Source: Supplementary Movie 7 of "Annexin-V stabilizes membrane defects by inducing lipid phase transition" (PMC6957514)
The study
The authors use high-speed atomic force microscopy (HS-AFM), with fluorescence methods and simulations, to examine how annexin-V (A5), a calcium-dependent membrane-binding protein implicated in membrane repair, interacts with lipid bilayers. The system is cell-free: purified human placental A5 on synthetic DOPC/DOPS (1:1) bilayers supported on mica, in buffer with 2 mM calcium. A5 trimers can assemble into ordered 2D lattices on such membranes.

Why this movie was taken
It follows Supplementary Movies 5 and 6 in the same series. Lipid vesicles had been added around A5-covered patches, then supplemental A5 was injected. This movie looks closely at the A5 2D-lattice near a small membrane defect. There is one panel and no fluorescent marker; the image is surface topography in false colour (no colour bar; darker is presumably lower, so the large dark area is presumably the defect). The field is 150 x 150 nm, 0.2 s per frame; the printed clock runs 0.0 to 13.0 s.

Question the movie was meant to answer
With extra A5 present, what, if anything, happens over time to the A5 lattice and to the membrane defect?

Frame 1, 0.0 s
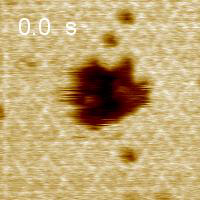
Annexin-V covers a synthetic DOPC/DOPS bilayer on mica and surrounds a gap in the layer roughly 50-60 nm across. From other work, calcium bridges A5's convex face to phosphatidylserine headgroups; bound monomers join into trimers, and trimers pack into 2D lattices, including a p6 honeycomb of ring trimers with a repeat near 18 nm whose central holes can each hold an extra, loosely held trimer [PMC9778525, PMC8217563]. Such a crystal is thought to immobilise lipids and stiffen a torn membrane's rim. With A5 freshly supplied, the experiment asks whether the lattice around the gap stays put, reorganises or grows, and whether the gap changes with it.

At the start the gap is open. Its rim is notched on a scale of about 10 nm, as expected if it is built from discrete protein units, and its left edge is streaked along the scan lines, so units there are probably moving faster than a frame is recorded, although unstable tip tracking at a steep edge could look similar. The surrounding layer has a few isolated pits about 12 nm wide, probably central holes lacking their trimer; two lie about 21 nm apart, close to one repeat. The gap's floor is stepped: a darker core lies inside a shelf about as low as the pits. The shelf is probably A5-free bilayer and the core the membrane defect itself, exposing support, though heights here are uncalibrated. Faint raised patches on the floor could be protein, lipid or the support.

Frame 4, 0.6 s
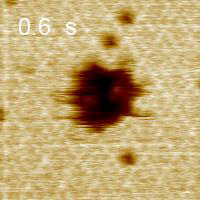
Annexin-V docks at the gap's right edge in a single step. The rim kept its outline until 0.4 s; by 0.6 s a raised unit about 13-15 nm across occupies the right-hand lobe, and the neighbouring upper-right notch has become shallower and streaky. That size fits one A5 trimer docking against the lattice edge, where it gains lateral contacts as well as calcium-lipid binding. The protein could come from solution or by diffusion from nearby membrane; its arrival was not resolved. Dark streaks above and below the new unit suggest that its contacts are still loose or a seam remains, and one frame cannot show that it will stay or that the gap is beginning to fill.

The isolated pits remain empty and in register, so the surrounding lattice holds still while the rim changes. The clearer raised patch inside also stays put, arguing against a freely diffusing molecule.

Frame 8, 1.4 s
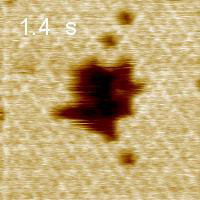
Annexin-V is gaining and losing units around the rim with little net closure. The unit that docked on the right has stayed for 0.8 s, and the dark seam below it has closed, suggesting that lateral contacts with the lattice hold it. Elsewhere, protein has probably left or shifted: a pointed notch about one trimer wide opens at the bottom by 0.8 s and persists, and the upper-right notch is deep again by 1.0 s. At the lower left, a site about one trimer wide flickers in streaks at 1.0-1.2 s and is clearly empty at 1.4 s, as expected if a loosely held unit hopped in and out before leaving. Meanwhile, the streaked middle-left edge has firmed up.

Rim units have fewer neighbours than interior ones, which probably explains this exchange: the same isolated pits persist and the surrounding lattice keeps its register. The patch inside also stays put, so it is probably attached to the floor.

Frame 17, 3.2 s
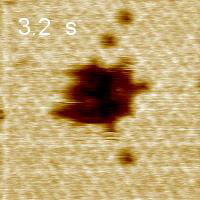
Annexin-V is still exchanging at the gap's rim, so the edge is remodelling with little net closure. The lower-left site shows the hopping again: raised streaks cross it at 2.0 and 2.4 s, as if a trimer were visiting, yet it is empty by 2.6 s and still open now. A more substantial gain comes after 2.8 s, when the lower margin, ragged until then, becomes a cleaner edge and most of the bottom lobe fills, leaving a narrow notch with streaks beneath it. About one trimer's worth of protein probably docked there, still loosely; whether it stays is open.

Over the same interval the middle-left rim retreats by several nanometres, so its earlier firming did not last. Protein may have moved from there along the rim, or the loss and gain may be independent; the frames do not trace it. The unit docked on the right still holds, and the isolated pits stay empty and in place, so turnover remains concentrated at the under-coordinated rim even with extra A5 present.

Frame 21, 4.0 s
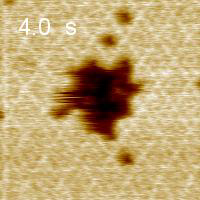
Annexin-V at the gap's rim keeps trading places: the trimer-sized gain at the bottom did not last. That site streaks at 3.4 s, opens again by 3.6 s and is a deep, pointed notch by 3.8 s and now, as expected if the protein there never made enough lateral contacts to lock in.

On the left, protein firms up the middle rim at 3.6-3.8 s. Streaks then cross the margin just below, and by 4.0 s a raised unit occupies that margin, nearly cutting off the lower-left pocket, while the middle-left site breaks into streaks. One trimer may have hopped between these neighbouring sites, but independent exchange with solution would look the same.

The upper-right notch alternates between shallow and deep, so its present depth is probably one more visit-and-leave cycle. The gap has changed shape with little net closure, while the isolated pits stay empty and in register, again placing the mobility at the rim.

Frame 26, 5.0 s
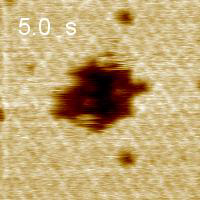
Annexin-V has now changed inside the lattice as well as at the rim: the isolated vacancy nearest the gap's upper edge, empty through 4.8 s, is filled at 5.0 s. In the same frame the ring trimer between that vacancy and the gap becomes streaky, and the upper-right notch is mostly covered. That rim trimer may be hopping into its empty neighbours, passing the hole to the gap; a trimer arriving from solution would also fill the vacancy, and one frame cannot show that it will stay. Mobility is therefore not confined to the rim, although the more distant pits remain.

On the left, protein closes the lower-left pocket at 4.2-4.4 s, but it reopens by 4.6 s. At 5.0 s the middle-left trimer just above it is lost too, merging both sites into one broad bay, the largest loss so far. Against this, the pointed bottom notch, open since 0.8 s apart from brief visits, fills by 4.8-5.0 s. Streaked protein along the lower-left margin is probably loosely held. Gains and losses again roughly cancel, so the gap stays open with a new shape.

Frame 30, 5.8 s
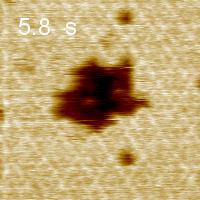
Annexin-V trimers probably move through neighbouring sites above the gap, and the top of the rim ends up with more protein than before. The vacancy that filled at 5.0 s stays filled while the rim site beneath it opens into a peaked notch at 5.2-5.4 s, as if the rim trimer had stepped back into the empty hole. By 5.6 s a trimer-sized unit fills that rim site again, yet the former vacancy shows only a small, faint depression, much shallower than when empty. Both sites are now probably occupied, so the second trimer came from elsewhere along the gap or from solution. The faint depression suggests that the inner trimer is loosely held.

The right side swaps sites: its cleft persists through 5.6 s, then closes at 5.8 s as another opens about 12 nm below. The trimer that docked there early, stable until now, probably hopped one site upward, from its ring position into the neighbouring six-fold hole.

The middle-left and lower-left sites stay empty, keeping that bay broad, and protein streaking over the lower-left margin is gone by 5.6 s. The two deep pits stay unchanged, so the lattice framework remains fixed.

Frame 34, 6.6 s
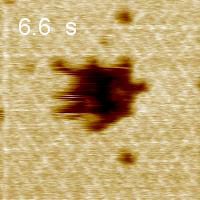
Annexin-V is still shuffling between rim sites, with no clear net closure. On the right, the trimer that had apparently moved up one site was back by 6.0 s: the lower cleft closed as the upper one reopened, and this arrangement holds through 6.6 s. The reversal favours one unit hopping between two neighbouring sites, although exchange with solution still fits.

On the left, the broad bay open since 5.0 s persists through 6.4 s. Then protein probably leaves a site at the lattice edge that had been filled until now: the adjoining rim streaks at 6.4 s, and by 6.6 s a trimer-sized notch opens there, joined to the gap by a narrow channel. In the same frame raised streaks cross the empty middle-left site and raised protein appears along the lower-left margin, as expected for arriving, loosely held units. Loss and gain could be linked by trimers stepping down the rim, but no path is resolved.

The site above the gap keeps its trimer, with only a faint, changing depression, while the two deep pits stay fixed, so the wider lattice keeps its register.

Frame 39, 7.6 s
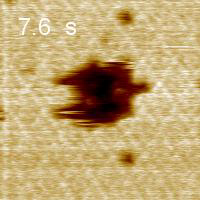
Annexin-V refills the middle-left site by 6.8 s, after it stood empty from 5.0 to 6.4 s, and then the left edge shows the kind of one-site swap seen earlier on the right. The gain divides the broad bay, leaving the lower-left pocket on its own; it closely follows the opening of the upper-left notch, so trimers may have stepped down the rim. The notch fills at 7.0 s, reopens by 7.2 s and fills again at 7.6 s. In that last frame a new notch opens about 12 nm below, so the ring trimer between the two sites probably moved up into the six-fold hole, carrying the vacancy down. The fill at 7.0 s had no such neighbouring loss, so that unit probably came from solution or from elsewhere along the gap.

The raised protein at the lower-left margin stays through 6.8 s but is gone by 7.0 s, a brief visit. Streaks at 7.6 s suggest loosely held units are returning there and at the upper right. The right-hand trimer and the two deep pits hold throughout, so the gap reshapes within a fixed lattice, without clear net closure.

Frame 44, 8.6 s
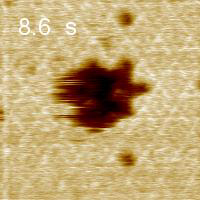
Annexin-V units at the left edge are probably still swapping places with neighbouring empty sites, and the swaps are reversible. By 7.8 s the upper-left notch has reopened and the site below it has refilled, undoing the last exchange as if one trimer had stepped back. That arrangement holds through 8.2 s, then the upper notch fills at 8.4 s without an obvious loss beside it.

By 8.6 s the middle-left rim has opened into a broad, streaked bay spanning two neighbouring trimer sites, while raised protein occupies most of the lower-left pocket, which was clear from 7.8 to 8.2 s. The lower of the two trimers may have stepped down into the pocket; the upper site is only half lost, so its trimer is probably still coming and going within a scan. Exchange with solution could look the same.

At the bottom, protein fills the right shoulder at 8.0-8.2 s, leaving a pointed notch, then part of that gain is lost. The right-hand trimer and the two deep pits hold, so extra A5 still brings no clear net closure.

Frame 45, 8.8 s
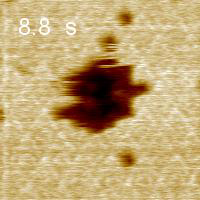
Annexin-V units probably swap places at two stretches of the rim at once, and the holes move again without net closure. On the left, the previous shift reverses: protein refills the lower part of the middle-left bay while the lower-left pocket empties into a clean point, as if a trimer stepped back up one site, though exchange with solution still fits.

Along the top, the trimer that had occupied the hole above the gap since 5.0 s leaves, and that pit is distinctly deep again. Protein now covers much of the upper-right notch, while the rim unit between the two is largely gone and streaked. The simplest reading is a short chain: the rim trimer steps sideways into the notch and the inner trimer begins to follow it toward the gap. The filled notch ends in an abrupt straight edge along a scan line, so that unit may have moved again before the scan finished. The right-hand trimer and the two deep pits stay put.

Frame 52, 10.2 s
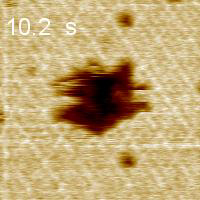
Annexin-V gives its clearest sign yet of hopping between adjacent rim sites. The right-hand trimer holds until 10.0 s, but at 10.2 s its upper cleft is cut off along one scan line and a second cleft appears at the site below. The trimer probably moved up one place during the scan, so both positions register in part; departure and unrelated docking in the same fraction of a second are less likely.

Along the top, protein fully fills the upper-right notch at 9.0 s while the rim site beside it is a clear peaked hole; by 9.2 s the notch is empty and the rim site full, as if that trimer stepped back. The hole above the gap also regains its trimer by 9.2 s, so its departure lasted about two frames. The notch and rim site become streaked again by 10.0 s.

At the lower left, protein crosses the pocket at 9.2 s while an angled notch cuts into lattice about one repeat away; both changes reverse by 9.4 s. These sites are not direct neighbours, so a single hop cannot link them.

The two deep pits keep their positions, and the gap shows no clear net closure despite the extra A5.

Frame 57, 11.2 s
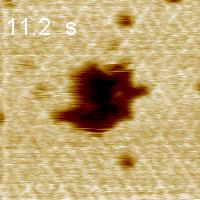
Annexin-V now seems to pass a hole from the rim back into the lattice. The upper part of the middle-left rim, streaked for over a second, is a clear notch at 10.4 s, narrows at 10.6 s and fills at 10.8 s, leaving a nearly straight left edge above the open lower-left pocket. In that same frame a shallow, trimer-sized pit appears one site behind it, over a six-fold hole where the lattice had been continuous, and it persists through 11.2 s. The loosely held central trimer probably stepped outward into the notch, so the rim gained a unit without any new protein. Docking from solution with an unrelated loss nearby could look the same. The pit is much shallower than a fully empty hole, so it is probably still visited during scanning.

On the right, the trimer is back in its lower site by 10.4 s, which supports the brief hop inferred at 10.2 s. At 11.2 s streaked protein partly covers the upper-right notch and the bottom tip, probably loosely held visitors. The two deep pits stay fixed. The gap is slightly smaller, but part of that loss looks like vacancy relocated into the lattice rather than repaired.

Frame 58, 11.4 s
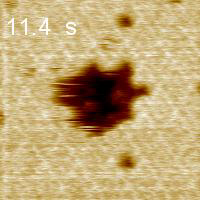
Annexin-V's left rim probably rearranges in a single 0.2 s step, and the holes change place again. The middle-left edge, nearly straight at 11.2 s, opens by 11.4 s into a bay spanning two ring sites, while two other sites gain protein: the lower-left pocket below it fills, and the shallow pit in the lattice behind it disappears. Two losses and two gains balance. One trimer could have stepped down into the pocket while the other stepped back into the six-fold hole it probably came from at 10.8 s, returning that vacancy to the gap. Unrelated loss and docking could look the same, but four changes would have to coincide. Bright single-line streaks crossing the bay suggest protein briefly revisiting it during the scan, and streaks along the new lower-left margin suggest its occupant is not yet locked in.

Protein also leaves the upper-right notch, confirming a brief visit. The right-hand trimer and two deep pits hold, without clear net closure.

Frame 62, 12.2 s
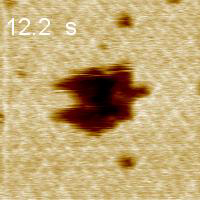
Annexin-V at the left rim now behaves much like a two-position switch, the strongest case so far for one trimer hopping between neighbouring sites. Protein fills the lower-left pocket through 11.6 s, occupies the middle-left site at 11.8 s, returns to the pocket at 12.0 s, and is back in the middle by 12.2 s. Each time one site fills, the other opens. Unrelated docking and loss would have to coincide three times, so a local hop is more likely, although the path is unresolved. Dwells of only one or two frames suggest that neither site binds it firmly.

Protein also briefly enters the bottom tip at 11.8 s, while a trimer-sized pit opens in the adjoining lattice. Both reverse by 12.0 s, as if a lattice trimer stepped into the gap and back. Along the top, streaks over the upper-right notch at 11.6 and 12.2 s suggest visiting units. The right-hand trimer and two deep pits hold, and the gap does not close.

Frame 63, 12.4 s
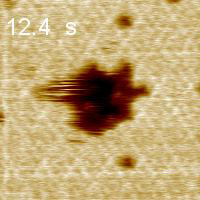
Annexin-V at the left rim switches again: the lower-left pocket fills as the middle-left site opens, the fourth such paired change in a row, which further favours one trimer hopping between neighbouring sites. This time the vacated site does not stay cleanly empty. Alternating raised and low scan lines cross it and the notch above, so protein is probably entering and leaving within milliseconds, faster than the 0.2 s swaps can show, although unstable tip tracking at the edge could add to the streaks.

The disturbance also reaches about 13 nm, roughly one trimer, into lattice that was continuous at 12.2 s. A trimer behind the rim may be stepping forward into the opening and back, as the hole loses it neighbours on that side.

Along the top, visiting protein has left the upper-right notch, and the lattice vacancy above the gap is nearly filled. The right-hand trimer and two deep pits hold, without clear net closure.

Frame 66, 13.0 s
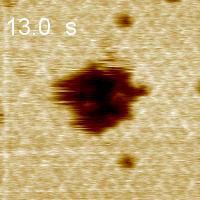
Annexin-V fills the middle-left bay by 12.6 s without reopening the lower-left pocket, so the two-site hop I favoured cannot explain every swap there. Instead, two holes appear behind the new straight rim: a shallow pit about one trimer behind it, where the lattice was disturbed at 12.4 s, and an upper-left notch on a narrow channel. Both persist at 12.8 s. At 13.0 s both fill as the bay, two ring sites wide, reopens. Two trimers probably stepped forward from neighbouring six-fold holes into the bay and back, with vacancies moving the opposite way, though coincident exchange with solution remains possible.

Along the top, protein covers the upper-right notch by 13.0 s as the rim unit beside it thins into streaks, another likely sideways hop. The right-hand trimer and two deep pits hold.

After 13 s the protein rim is reshaped but has not closed over the gap. The darker core of the floor, probably the defect in the bilayer itself, kept its outline while trimers came and went on the shelf around it, so this run shows neither sealing nor tearing.

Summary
Annexin-V binds phosphatidylserine through calcium and, from other work, forms a honeycomb of ring trimers whose six-fold holes each take a looser central trimer [PMC9778525, PMC8217563]. Here the isolated pits, and nearly all the rim notches, sit at those holes, so the mobile units are probably ring trimers at the gap and central trimers beside it, both short of neighbours. Protein docked on the right by 0.6 s and mostly stayed, with brief one-site hops at 5.8 and 10.2 s. The hole above the gap filled at 5.0 s and, apart from 8.8-9.0 s, stayed occupied; the bottom notch also filled by 5.0 s. The left lost protein: its lower pocket emptied at 1.4 s and its middle site from 5.0 to 6.4 s. Later the left sites traded occupancy repeatedly (7.6-8.8 and 11.4-13.0 s), often with gains and losses balanced, as expected of local hopping. Two deep pits above and below the gap kept their spacing (105.4 ± 0.4 nm on the printed scale), so the framework held while protein was redistributed.

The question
Largely answered for this 13 s run. With extra annexin-V present, the lattice keeps its arrangement while trimers at the rim come and go without net growth: the protein-free area fluctuates between about 2,100 and 2,530 nm² and averages 2,300 nm² in the first 2.2 s and 2,330 nm² in the last. The membrane defect itself also seems unchanged. The floor has a darker core inside a shelf close to the level of the vacant sites; in the preceding movie too, a deep pocket lies below A5-free bilayer. The core is therefore probably bare support, and its area (roughly 700-850 nm², depending on where its edge is drawn) shows no trend, while trimers exchange on the bilayer shelf around it. Heights are uncalibrated, so this assignment is probable. The lattice repeat reads 21-25 nm on the printed scale against 17.7 nm in other work, so lengths here are probably too large by about 1.3 times. There is no before-injection comparison, so what the extra protein contributes is unknown, and slower sealing remains possible.

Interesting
First, adjacent ring and central sites traded occupancy 17-21 times, depending on the cut-off, against about 5 expected if sites changed independently; the left pair did so in seven of eight or nine coincident changes. Central holes may thus serve as short-term stores from which trimers step to the rim while still membrane-bound. Confidence in hopping is moderate to high, although many unpaired changes remain and could be exchange with solution. Faster line scanning and washing out free protein would separate the two.

Second, the hole one site from the gap fills, while the two deep pits, at equivalent lattice positions, never do. Trimers may reach holes mainly from the rim rather than solution. Confidence is low, with so few sites; scoring vacancy lifetimes against distance from an edge would test it.

Third, the left rim is much more mobile than the right. The shape of the lattice edge may set how many contacts each site offers, but tip drag along the scan could contribute. Confidence in the difference is high, in its cause low. Rotating the scan, lowering the force and imaging other gaps would test it.

